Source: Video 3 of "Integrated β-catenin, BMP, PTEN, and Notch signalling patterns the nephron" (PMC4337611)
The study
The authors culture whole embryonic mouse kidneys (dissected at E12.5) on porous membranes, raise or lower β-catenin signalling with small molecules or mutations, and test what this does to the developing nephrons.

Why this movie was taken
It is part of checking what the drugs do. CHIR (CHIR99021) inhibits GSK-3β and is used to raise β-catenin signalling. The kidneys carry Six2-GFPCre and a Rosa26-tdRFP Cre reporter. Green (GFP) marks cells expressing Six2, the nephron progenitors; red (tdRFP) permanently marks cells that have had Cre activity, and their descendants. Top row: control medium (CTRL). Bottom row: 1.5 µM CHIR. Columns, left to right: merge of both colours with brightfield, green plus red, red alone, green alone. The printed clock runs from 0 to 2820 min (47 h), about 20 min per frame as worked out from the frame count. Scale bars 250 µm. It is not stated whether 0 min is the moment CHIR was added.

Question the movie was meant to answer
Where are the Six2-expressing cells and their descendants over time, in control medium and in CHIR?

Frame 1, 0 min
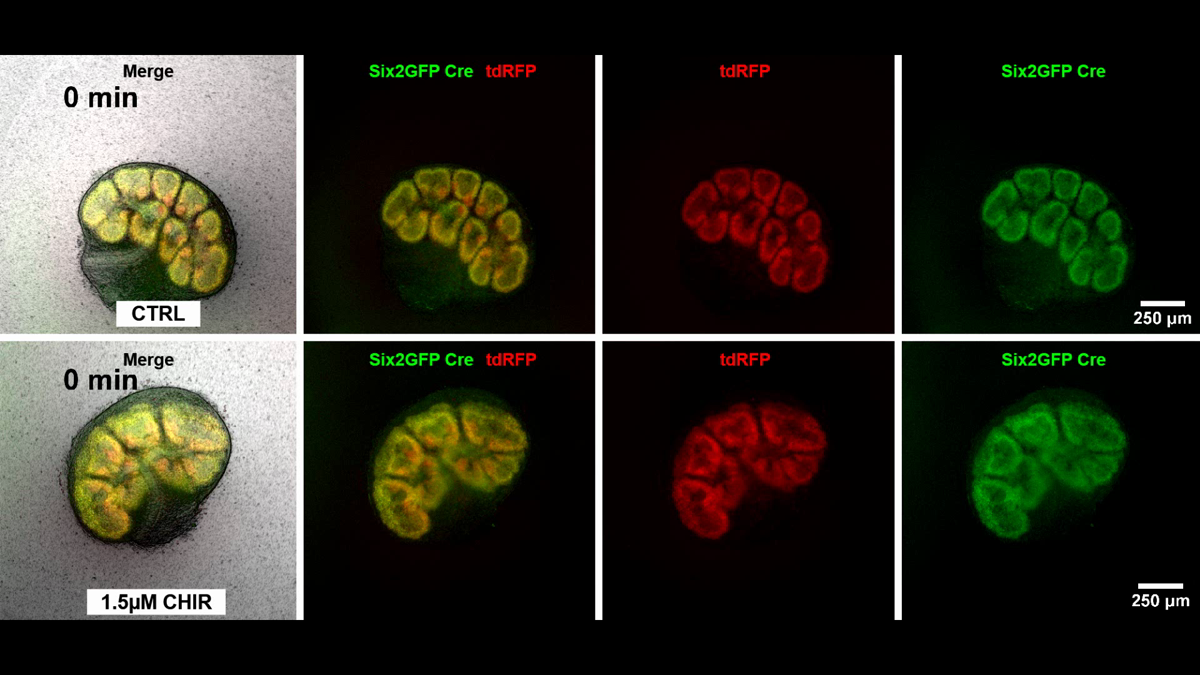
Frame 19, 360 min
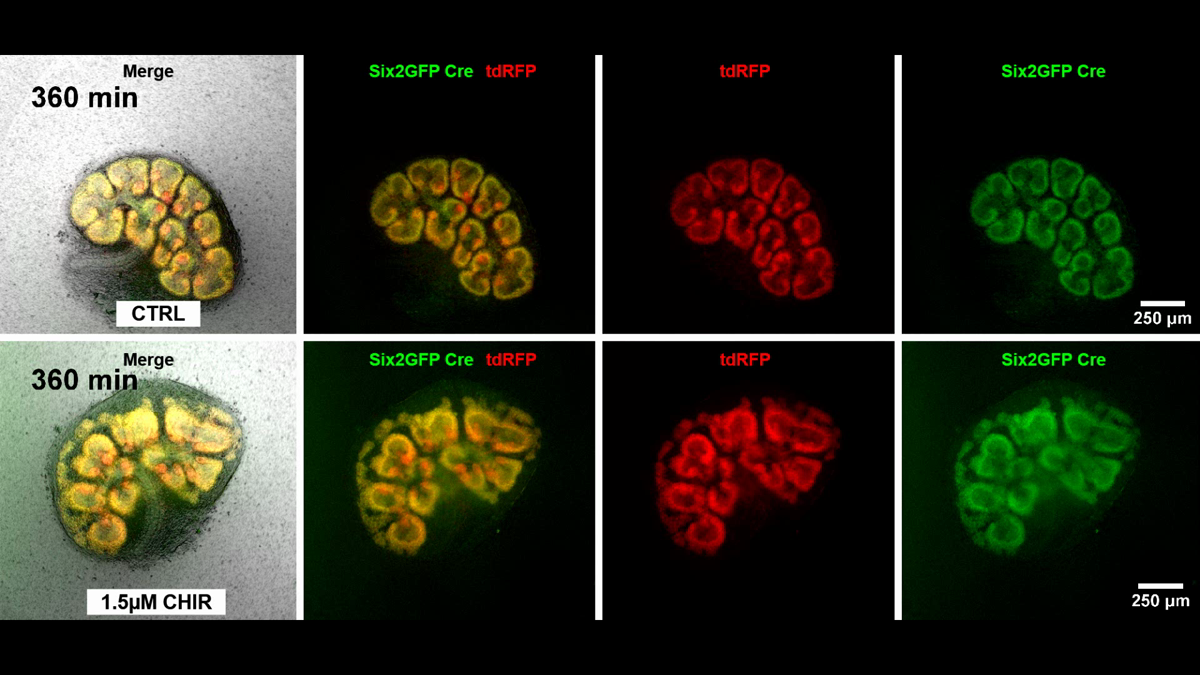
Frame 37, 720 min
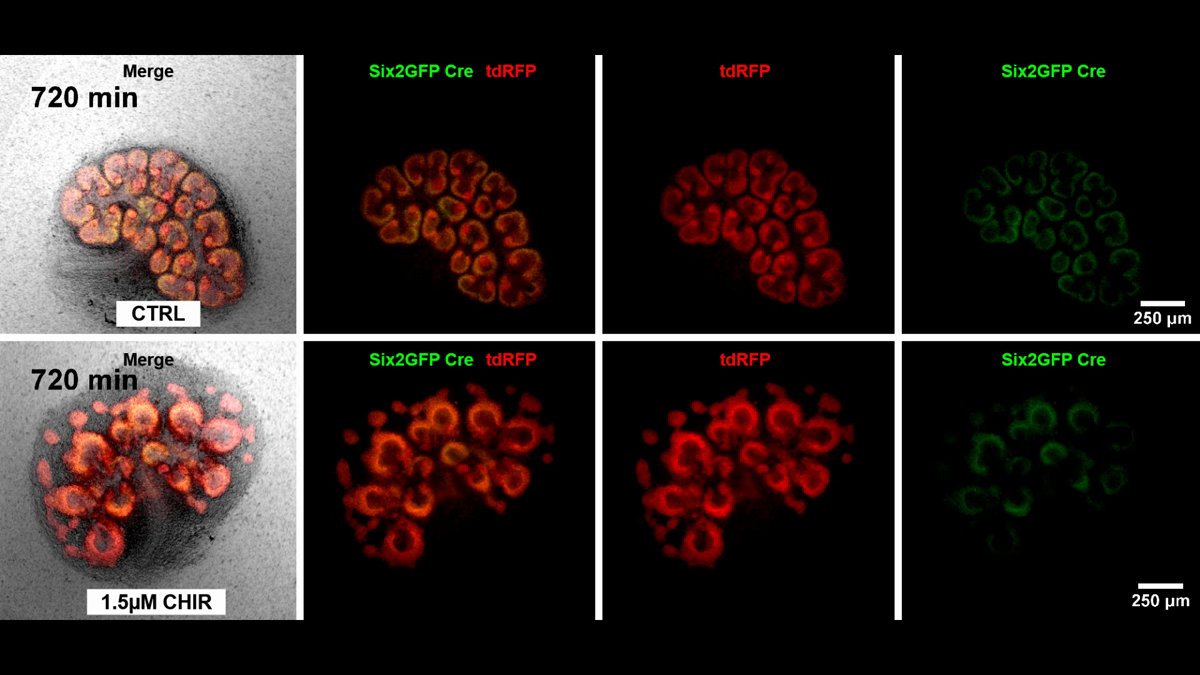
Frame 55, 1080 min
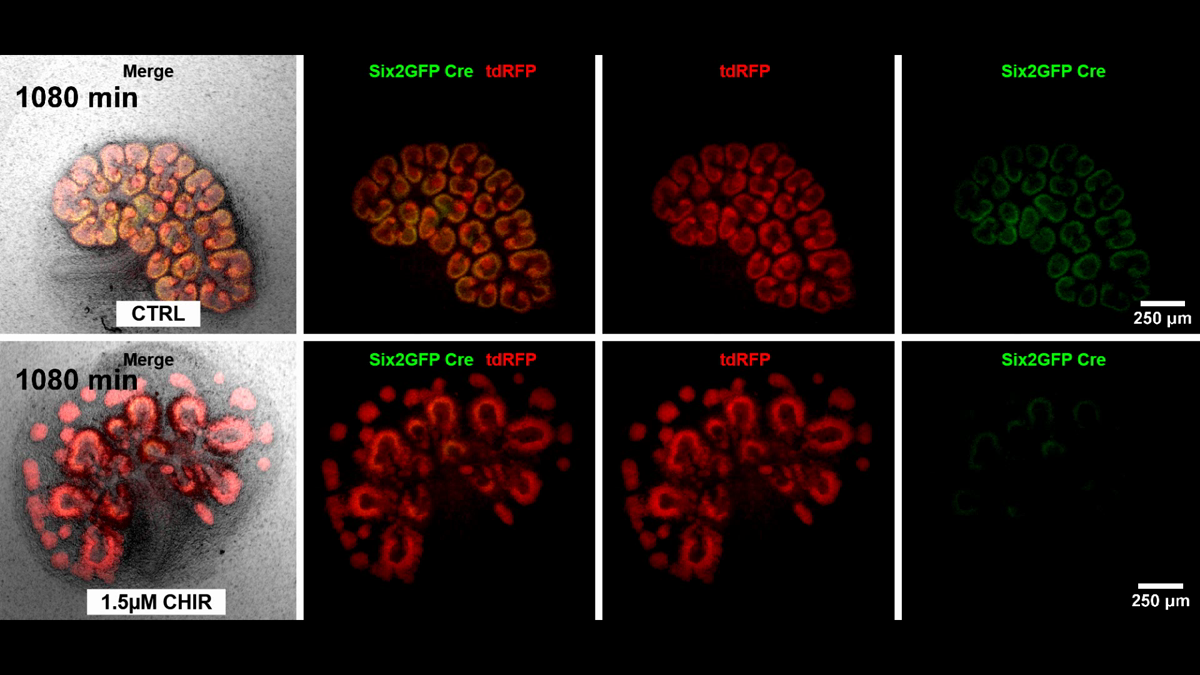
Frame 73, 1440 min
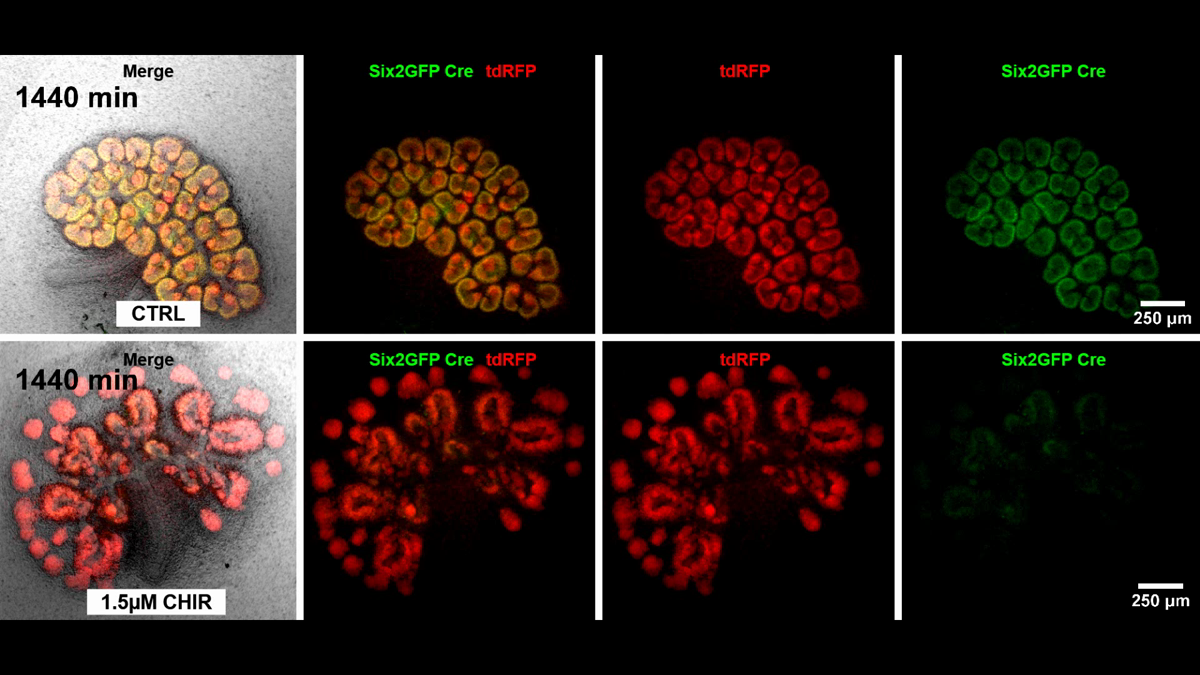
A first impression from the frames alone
The outer progenitor layer breaks into a row of separate droplets like a dewetting sheet. Frames: between about 160 and 640 min a continuous outer layer becomes ragged, opens gaps and resolves into a row of small rounded clumps following the kidney's margin, still holding GFP like the collars. The remaining cells stay as collars on the tips, so the cap splits into two populations. Established: cap cells normally move within the niche and remain associated with the tip, and strong CHIR promotes cadherin-dependent aggregation of isolated progenitors. Inference: cell-cell adhesion may come to exceed attachment to the tip, so the layer retracts into droplets whose size is set by layer thickness. Alternatively, unlabelled stroma may wedge into the cap and carve it up, or spreading on the membrane may tear it. The split itself is clear, the mechanism is not.

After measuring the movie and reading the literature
Drug-treated progenitor layer separates and breaks into clumps
In one cultured mouse kidney with raised β-catenin signalling, the outermost nephron progenitors separated from the ureteric tips and broke from a nearly continuous band into clumps within about 11 hours, which did not happen in the control; the source paper already shows such clumps becoming tip-independent "ectopic nephrons", and why the band breaks was not tested.

What cannot be decided comes first. No movie labels cadherins, stroma or single cells, so the cause of the break-up is untested. The claim rests on one CHIR kidney and one control.

Normally each ureteric tip carries a cap of Six2 progenitors, and cells near the tip are induced to form nephrons. The first reader saw the outer cap in CHIR break into droplets. That is seen: slits open at 200-320 min and clumps line the margin by 480-640 min. Margin gaps rise from 0 to 19.9% by 720 min in CHIR and reach 0.5% in control. A separate outer layer covers 16% of the arc at 240 min and 42% at 480 min. But mottling rises over the same frames, so I do not claim that peeling precedes breaking. Clumps hold GFP at first; by 880 min 4 of 5 have lost most of it relative to the collars, and one has not.

Spreading contributes: the margin grows 40% while covered length is flat after 320 min. Yet at about 24% growth, gaps are 12.0% in CHIR and 0.3% in control, which weakens tearing alone. Uneven spacing (CV 0.30-0.40, rough) does not support dewetting with a set size, but a proper test needs several kidneys.

The best inference is that CHIR induces outer progenitors in place and they condense together. Their fate fits: ectopic nephrons with induction and epithelial markers, and isolated progenitors aggregate in high CHIR through cadherins and β-catenin. Several results do not fit neatly. Clumps still hold GFP when they form; CHIR+ICG001 still gives small clumps; CHIR+LDN gives elongated masses; 6 µM CHIR looks more fused; and isolated cells did not aggregate at 1.25 µM.

Across Videos 4, 5, 6 and 8, tip-free peripheral structures appear in 7 of 7 CHIR-containing kidneys and in none of 4 plain controls, by eye. The band-to-clump step is visible in only 2 of 7 and partial in one.

The source paper already shows this kidney's split, origin and fate in Figure 2-figure supplement 3. What I did not find in the parts read is the intermediate: a band breaking into clumps within 11 h. It is a modest addition. Decisive tests: membrane-labelled progenitors with a Foxd1 reporter at 2-5 min intervals, cadherin loss in CHIR, and several kidneys per arm.

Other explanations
1. Dewetting with clump size set by thickness: about 10%. For: rounding, separation from the collars. Against: spacing CV 0.30-0.40 and covered length that does not shrink. The decisive test, spacing against thickness over several kidneys, cannot be run.
2. Tearing by spreading: about 20% as main cause. For: covered length flat after 320 min while the arc keeps growing; the CHIR explant spreads more (hull area +74% against +50% in control by frame 37). Against: at about 24% arc growth, gaps were 12.0% in CHIR (frame 25) and 0.3% in control (frame 33). One kidney each, so tearing is weakened, not excluded.
3. Stroma wedging in: about 10%. Unlabelled tissue lies in the gaps; whether it enters first is unseen and untestable here.
4. Different starting anatomy (broader caps, fewer tips in CHIR at time 0): a possible contributor; n = 1 per arm.
5. Focus, bleaching or display artefact: under 3%.

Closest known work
Nearest: PMC4337611 (source; opened in passages, four figures seen): same kidney, split, origin and fate. Left as new: only the unplotted intermediate, band to clumps within about 11 h, with its measurements.
PMC11463967 (opened in passages): dissociated progenitors aggregate in 5 µM CHIR through β-catenin and cadherins, with falling Six2. Differs: no tip, no layer to break, higher dose.
PMC6281319 (opened in passages): Wnt11 mutant progenitors lose stable tip attachment and differentiate early. Differs: they disperse.
PMC5018081 (opened in passages): normal cap cells are repelled within 10 µm of the tip and attracted beyond. Baseline only.
PMC11463962, PMC7924951 (search abstracts only): CHIR dose switches progenitors from self-renewal to differentiation.

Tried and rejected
Counting connected red components did not separate the arms: at the 40% threshold the control also rose, 15 to 29 components by frame 37, against 2 to 14 in CHIR, because thresholds split its dim mid-cap rims. It therefore goes against a simple count-based claim, and the margin measure was used instead. Two control contour analyses failed after frame 17; the gap measure was redone with masking and an overlay check, the detachment measure was not. Detachment falls after frame 25. Spacing peaks include collars. Clumps were tracked by hand-set positions. Absolute GFP decline was rejected because display scaling changes in both kidneys.

